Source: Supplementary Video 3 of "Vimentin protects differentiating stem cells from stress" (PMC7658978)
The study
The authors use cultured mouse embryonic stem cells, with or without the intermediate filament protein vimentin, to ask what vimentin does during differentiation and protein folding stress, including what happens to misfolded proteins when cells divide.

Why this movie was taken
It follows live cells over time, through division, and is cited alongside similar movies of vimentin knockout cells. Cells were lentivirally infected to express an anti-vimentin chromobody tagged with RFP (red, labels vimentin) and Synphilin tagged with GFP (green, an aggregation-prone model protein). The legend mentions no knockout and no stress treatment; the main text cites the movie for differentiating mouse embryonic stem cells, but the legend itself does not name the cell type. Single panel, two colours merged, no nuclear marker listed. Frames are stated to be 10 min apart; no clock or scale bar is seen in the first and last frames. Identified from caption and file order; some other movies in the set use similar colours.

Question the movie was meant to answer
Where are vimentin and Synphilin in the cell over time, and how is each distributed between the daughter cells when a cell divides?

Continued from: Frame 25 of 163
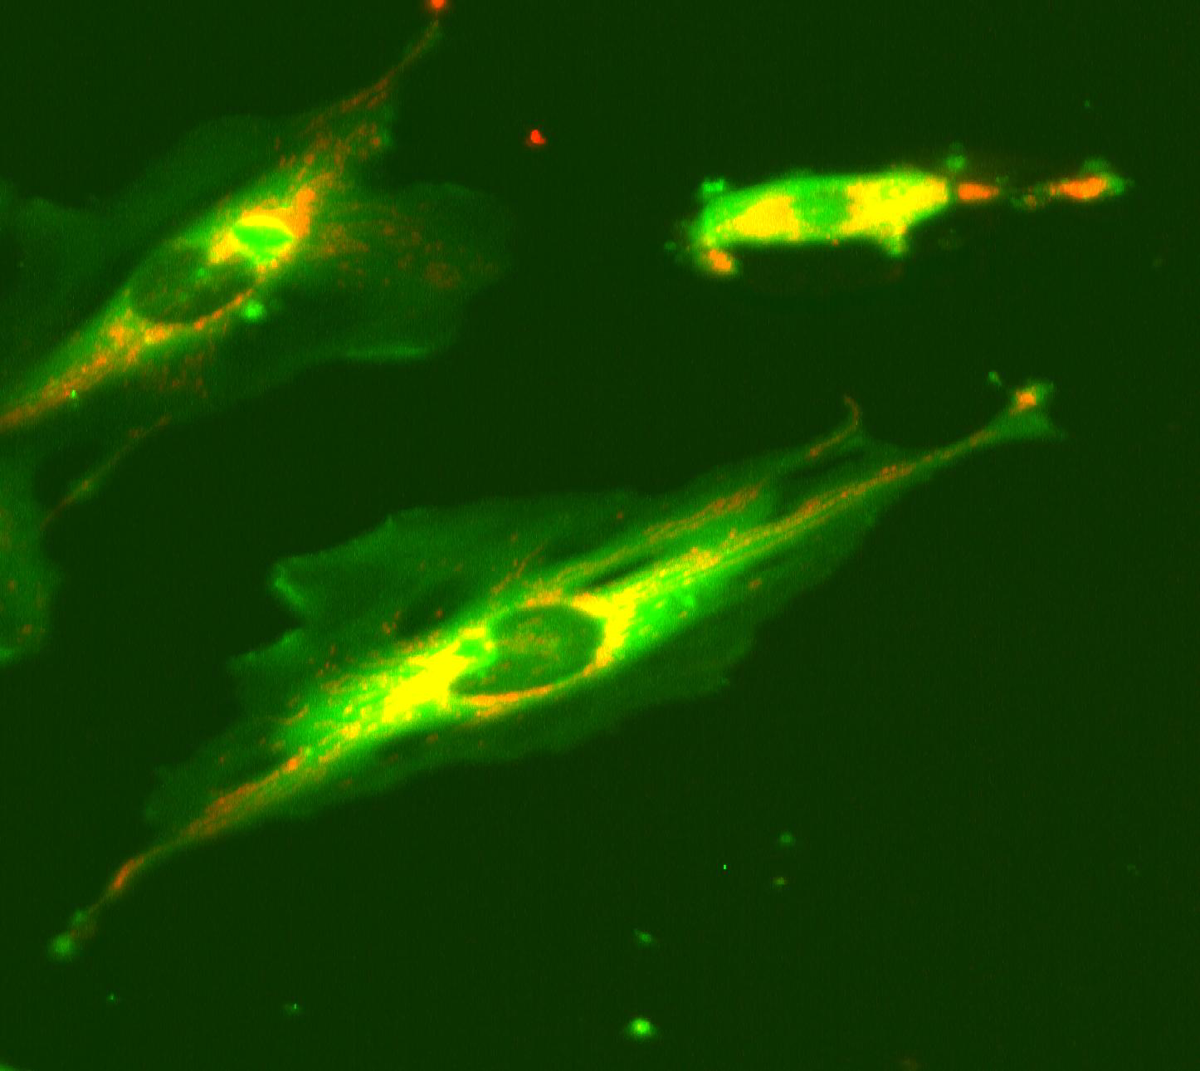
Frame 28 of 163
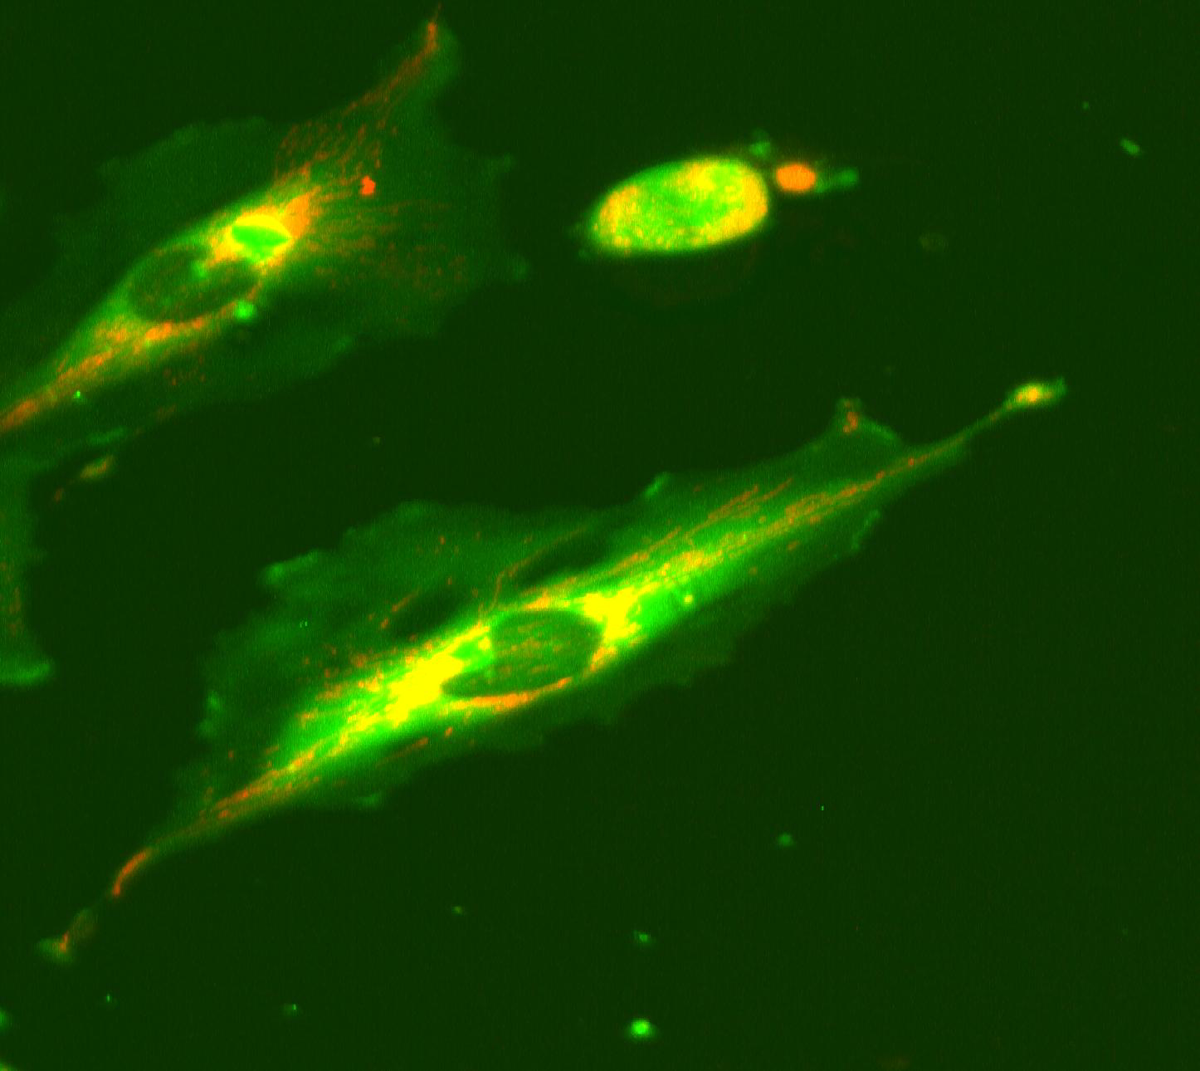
The detached branched cell is rounding up, and mitotic entry is now the likeliest explanation. Its last anchored strand lets go within the first 10 minutes and the body recoils the opposite way, back toward the upper elongated cell. The body then becomes a smooth, thick oval. Its vimentin-poor nuclear area is visible at first, then blurs until speckled vimentin and Synphilin cover the whole profile. That fits nuclear envelope breakdown and reorganisation of the perinuclear filaments, although rounding also places cytoplasm above and below the nucleus. The smooth outline argues against violent death blebbing. The inclusion persists through this: in every frame the brightest Synphilin forms one compact, roughly round patch at the end of the cell nearest the old strand. It has therefore neither dispersed nor split so far.

The strand's two vimentin-rich segments collapse into one dense clump just outside the body, which could be reabsorbed or left behind.

In the upper elongated cell, vimentin strands now fan into the older lamella, supporting filaments following protrusion. The lower cell spreads membrane around its hooked process. Both inclusion-bearing regions stay perinuclear.

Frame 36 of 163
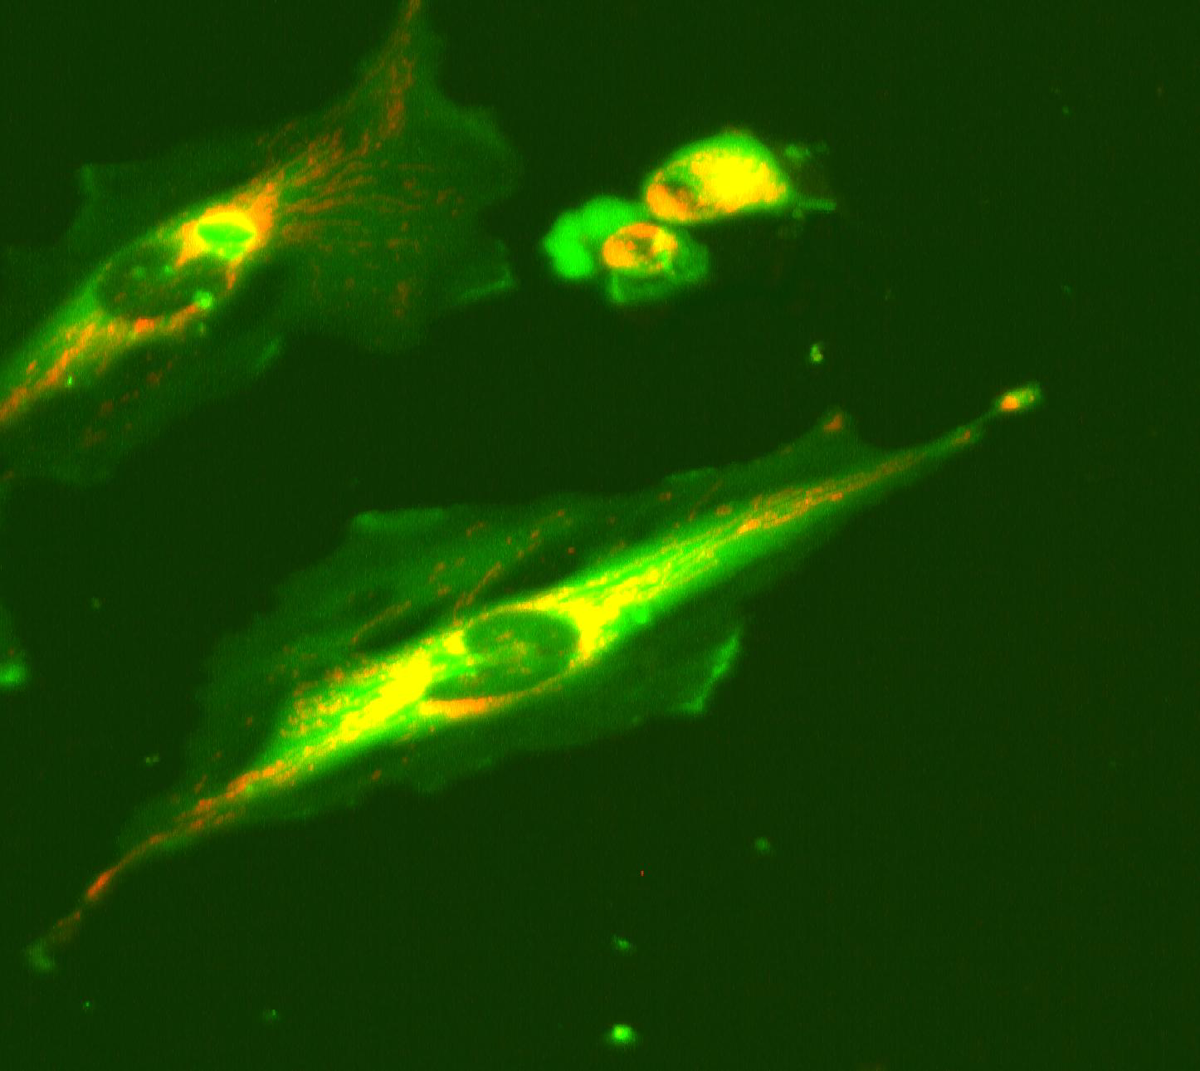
The branched cell has divided, so the rounding was mitotic rather than injury or simple detachment, and only one daughter shows the inclusion. The compact Synphilin patch is still visible in the round cell 20 minutes into this interval. Vimentin then shifts toward the end that held the patch, and the whole cell dims, probably because it lifts out of focus; the patch is lost for about 30 minutes. Two daughters appear within a single 10-minute step, with vimentin lying mainly on their facing sides and Synphilin outside it. Ten minutes later one compact, bright Synphilin body is back, in the larger daughter. One-sided inheritance is therefore likely, as in other cells where an aggresome stays with one spindle pole and passes to one daughter [PMC1750924], although no pole is marked here.

The daughters then begin to re-spread. Vimentin rings a darker patch in each, probably the reforming nucleus. The larger packs dense vimentin around its inclusion, while its sister has a thinner ring and vimentin-poor, Synphilin-rich lobes, probably blebs from cortical contraction. Vimentin looks unequally shared, although thickness and focus could exaggerate this.

The parent's dense outer clump disappears before cleavage, either reabsorbed or lost. In the upper neighbour, vimentin continues to cage a stable inclusion, while the particle captured earlier slides over the nuclear edge, riding in or on the cell.

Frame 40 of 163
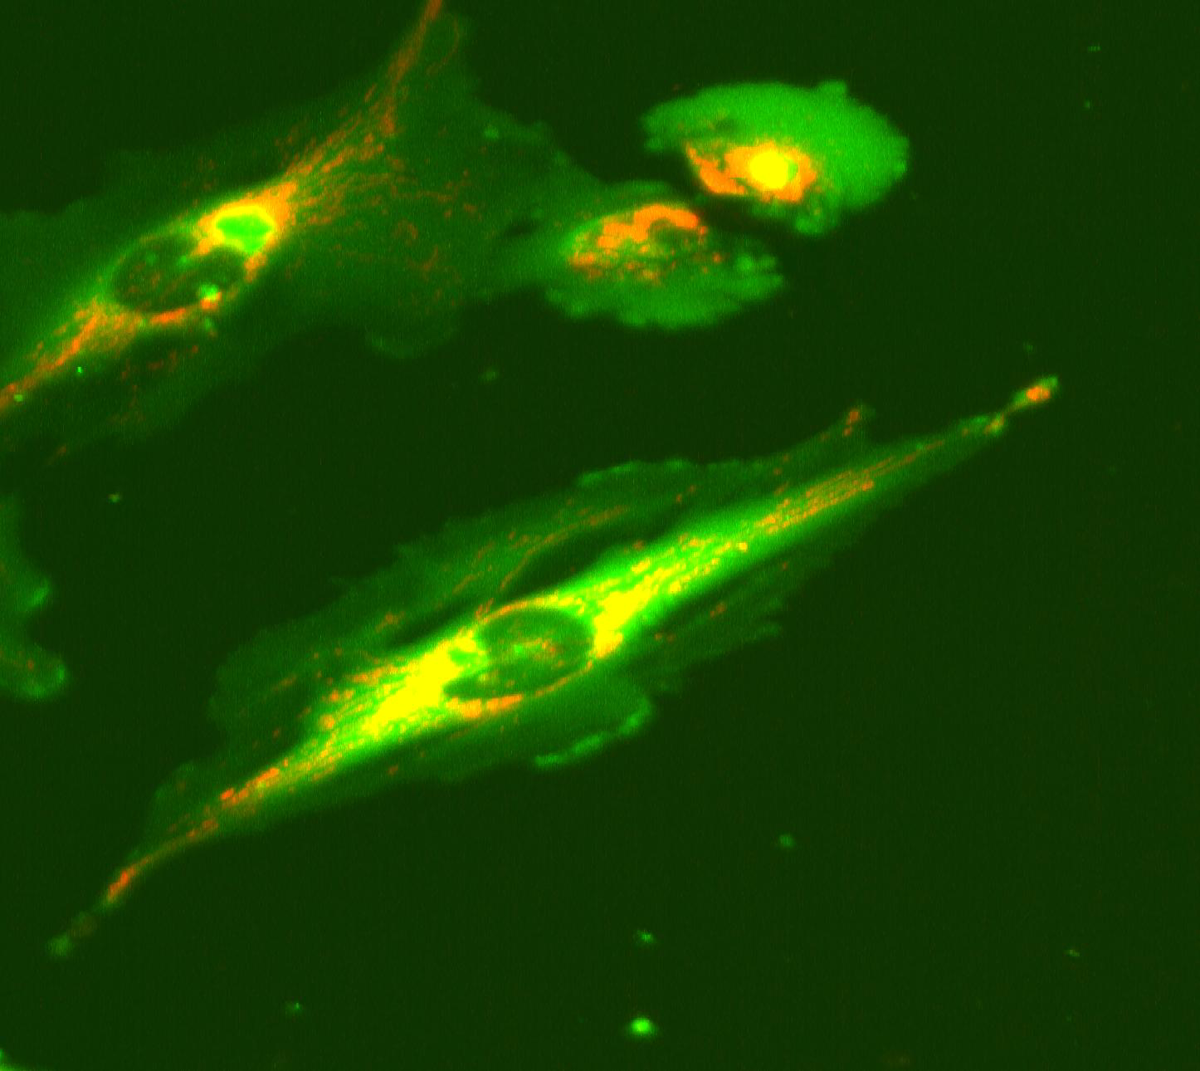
The daughters are re-entering interphase, and the larger one keeps the parent's inclusion. As this cell flattens, its dense mass resolves further into one compact, round Synphilin-rich body with vimentin overlapping and surrounding it. Its sister shows only small, changing Synphilin-bright spots and no comparable body. That supports unequal inheritance; dispersal and re-formation within the roughly 30 minutes when the inclusion was out of sight is possible but would have had to be fast and complete.

Vimentin goes to both daughters, with at least 60% of the signal in the larger one. The smaller daughter's ring opens into a thick band facing its sister, plus scattered fragments beside the vimentin-poor area that is probably its nucleus. These fragments may be pieces of network being redistributed and rebuilt; in other spreading cells, vimentin particles and short filaments assemble into longer ones.

The smaller daughter's lobes flatten into a sheet within 20 minutes, which then reaches the upper neighbour's lamella. The larger spreads mainly away from its sister. Diffuse Synphilin fills both sheets while vimentin stays central, so protrusion again precedes filament entry. Both neighbours' vimentin cores remain perinuclear.

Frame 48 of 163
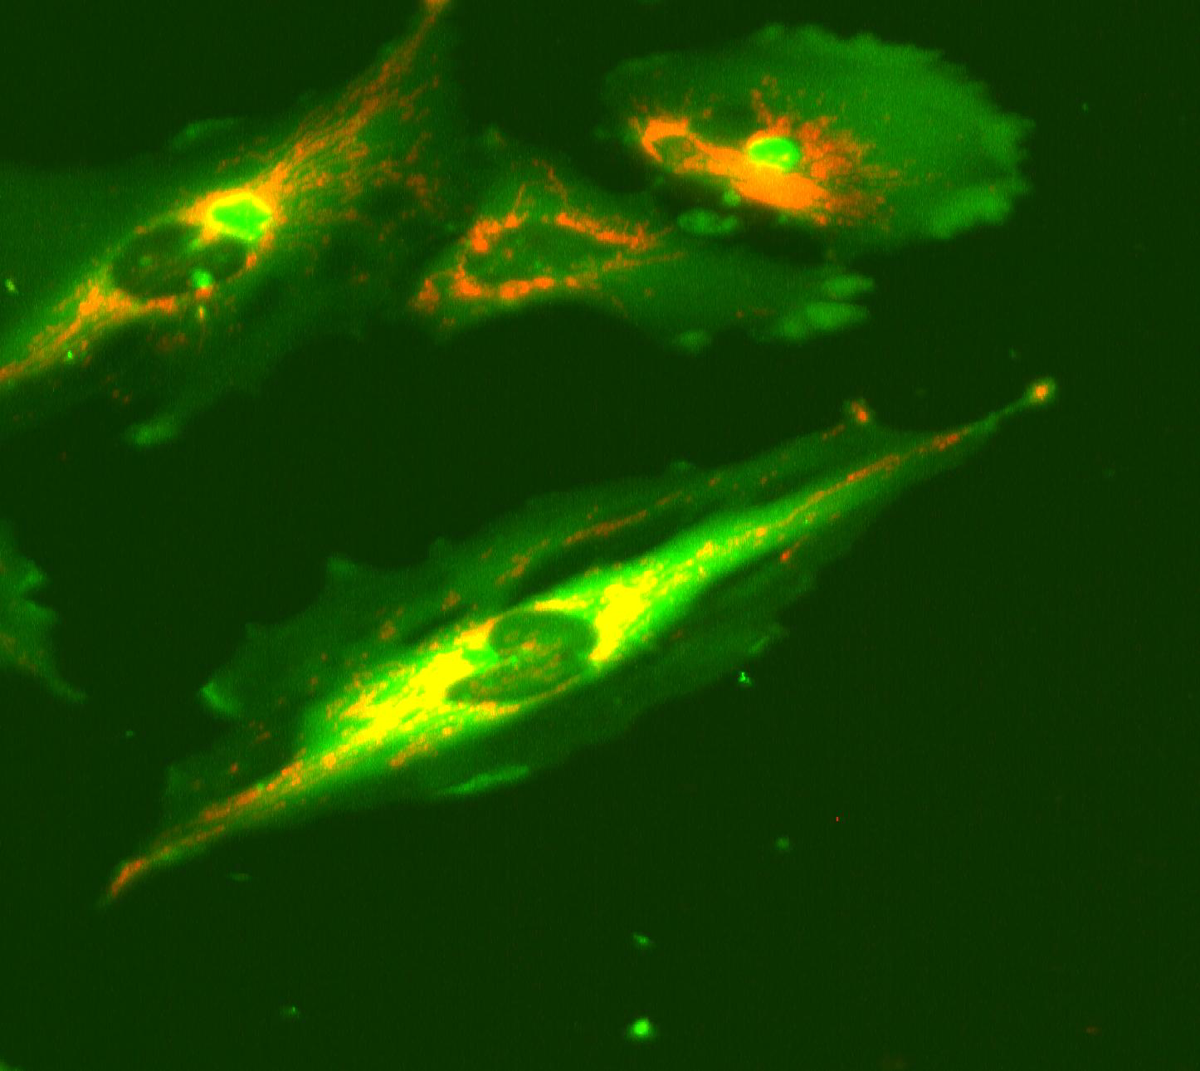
The two daughters settle into interphase, and their difference sharpens: the larger keeps one compact Synphilin inclusion, while the smaller still shows none. The inclusion's projected size has settled close to that of the parent's inclusion before rounding, which favours one body passed on whole over dispersal and re-formation.

As the larger daughter flattens over the first 30 minutes, vimentin clears from over the inclusion and surrounds it. Their earlier overlap was therefore probably filaments lying above or below the inclusion rather than mixed through it. Vimentin then radiates into the advancing lamella, trailing the Synphilin-filled edge, which fits filament transport and assembly behind protrusion. A dense vimentin mass remains beside the inclusion, so the network is only partly redistributed. This daughter now holds about two-thirds of the pair's measurable vimentin.

The smaller daughter elongates, and its vimentin band and fragments open into a nearly continuous frame around its probable nucleus, with fine filaments extending outward. It can rebuild a perinuclear network without a visible inclusion.

The upper neighbour's inclusion stays caged, and the lower cell retracts only a fine tip.

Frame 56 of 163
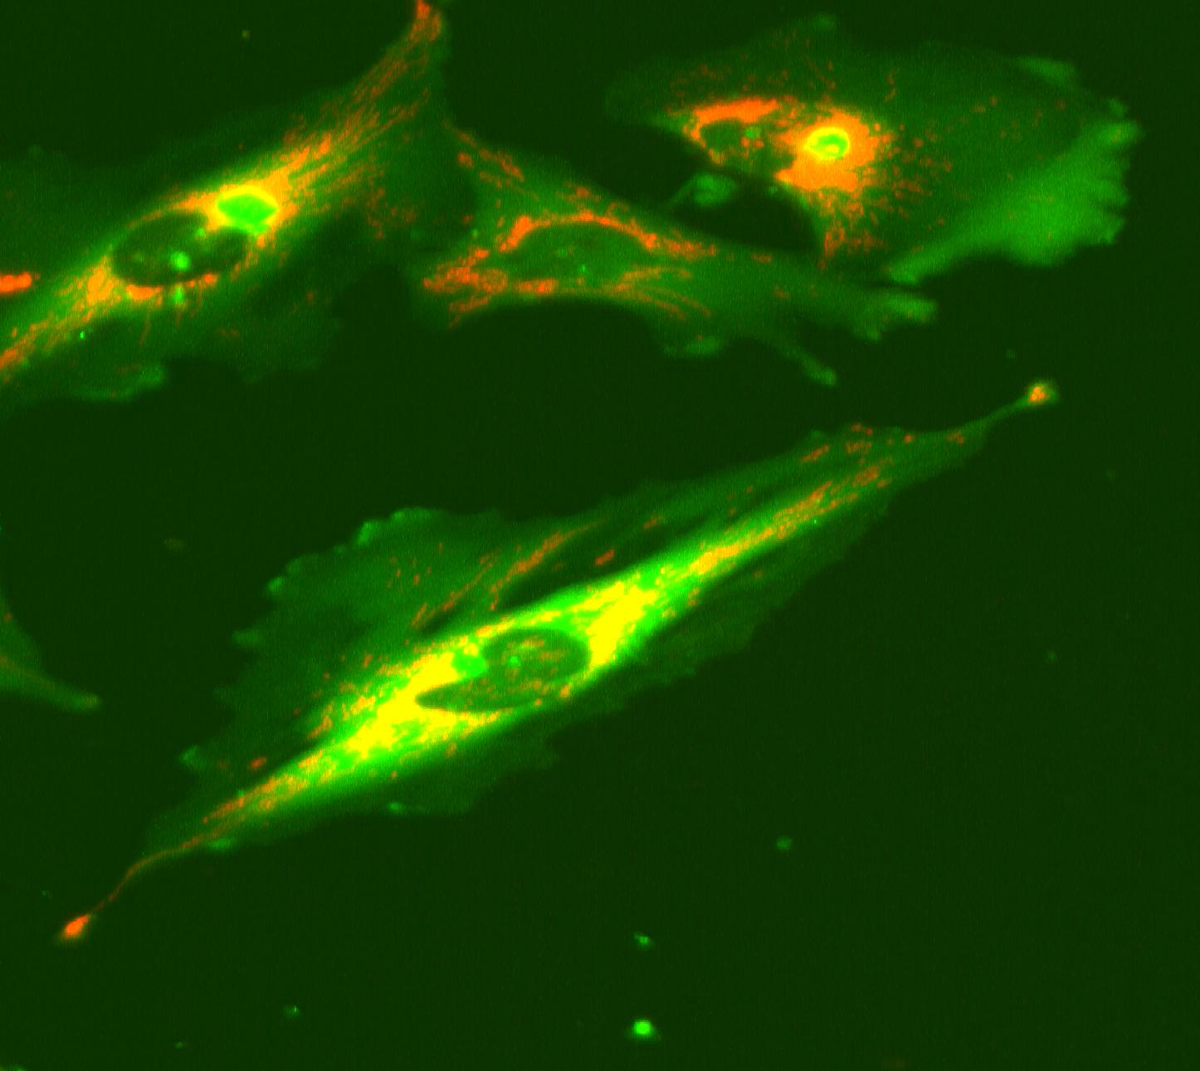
The larger daughter repolarises around its inclusion, and its vimentin reorganises from a lopsided mass into a more even cage. Over 80 minutes the inclusion advances with the cell, staying on the lamella side of the vimentin-poor area that is probably the nucleus. Vimentin gathers around it and short pieces radiate outward, consistent with an aggresome at a microtubule-organising centre, though no centrosome marker confirms this. The inclusion itself keeps nearly the same projected size; vimentin now overlaps its rim, so less of it shows free of filaments. There is no sign of clearance.

The smaller daughter still lacks a comparable inclusion, yet its perinuclear vimentin lengthens into filaments reaching both ends. Asymmetry in the inclusion therefore persists while both daughters rebuild networks. Near the end, their lamellae approach again.

In the lower cell, membrane fills in around the hooked process as its vimentin tip disperses. The opposite tip, rich in vimentin, moves outward on a thinning tether. The upper neighbour's caged inclusion holds its place.

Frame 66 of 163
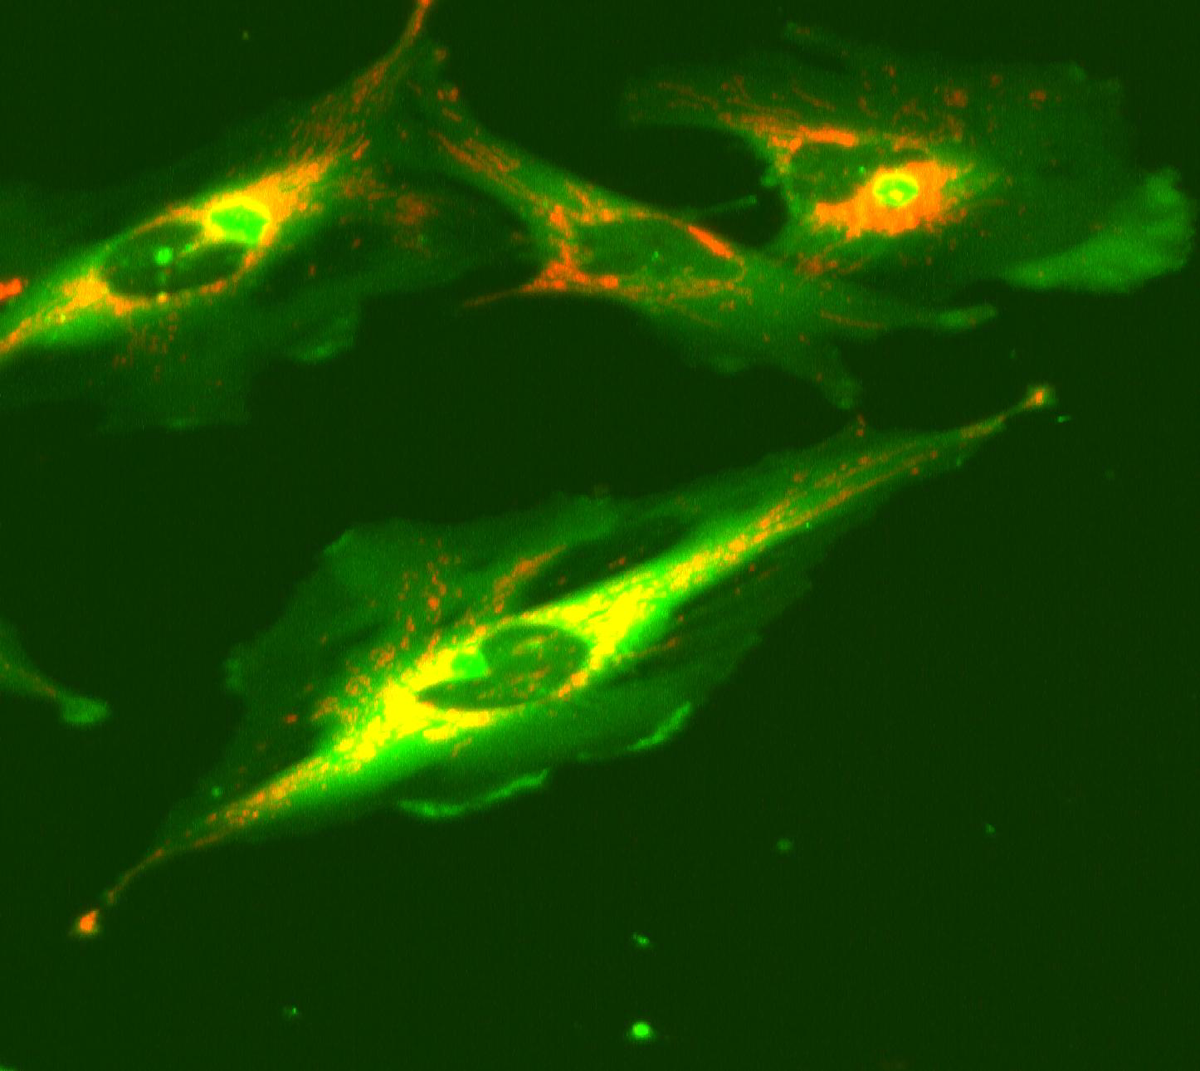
The two daughters migrate in the same direction, and the Synphilin difference between them persists: the larger daughter's inclusion travels with its nucleus, while the smaller still forms no comparable body. The inclusion stays between the larger daughter's nucleus and its advancing lamella, with dense vimentin remaining around it. That fits anchorage near a forward-positioned centrosome, though this is unmarked. Its two-toned look comes from vimentin overlapping its rim by varying amounts; its projected size stays about the same, so it gives no sign of clearance.

The smaller daughter's nucleus also advances. Vimentin gathers behind it and trails into a thin retracting tail, while filaments enter the lamella ahead, which comes up against its sister's rear. The Synphilin-filled bleb at that rear shrinks to a thread, probably as membrane withdraws.

In the lower cell, ruffles come and go without moving the core; a steady Synphilin-rich, vimentin-poor body at its nuclear edge may be an inclusion I had not resolved. The upper neighbour's caged inclusion stays put as vimentin fragments spread into its lamellae.

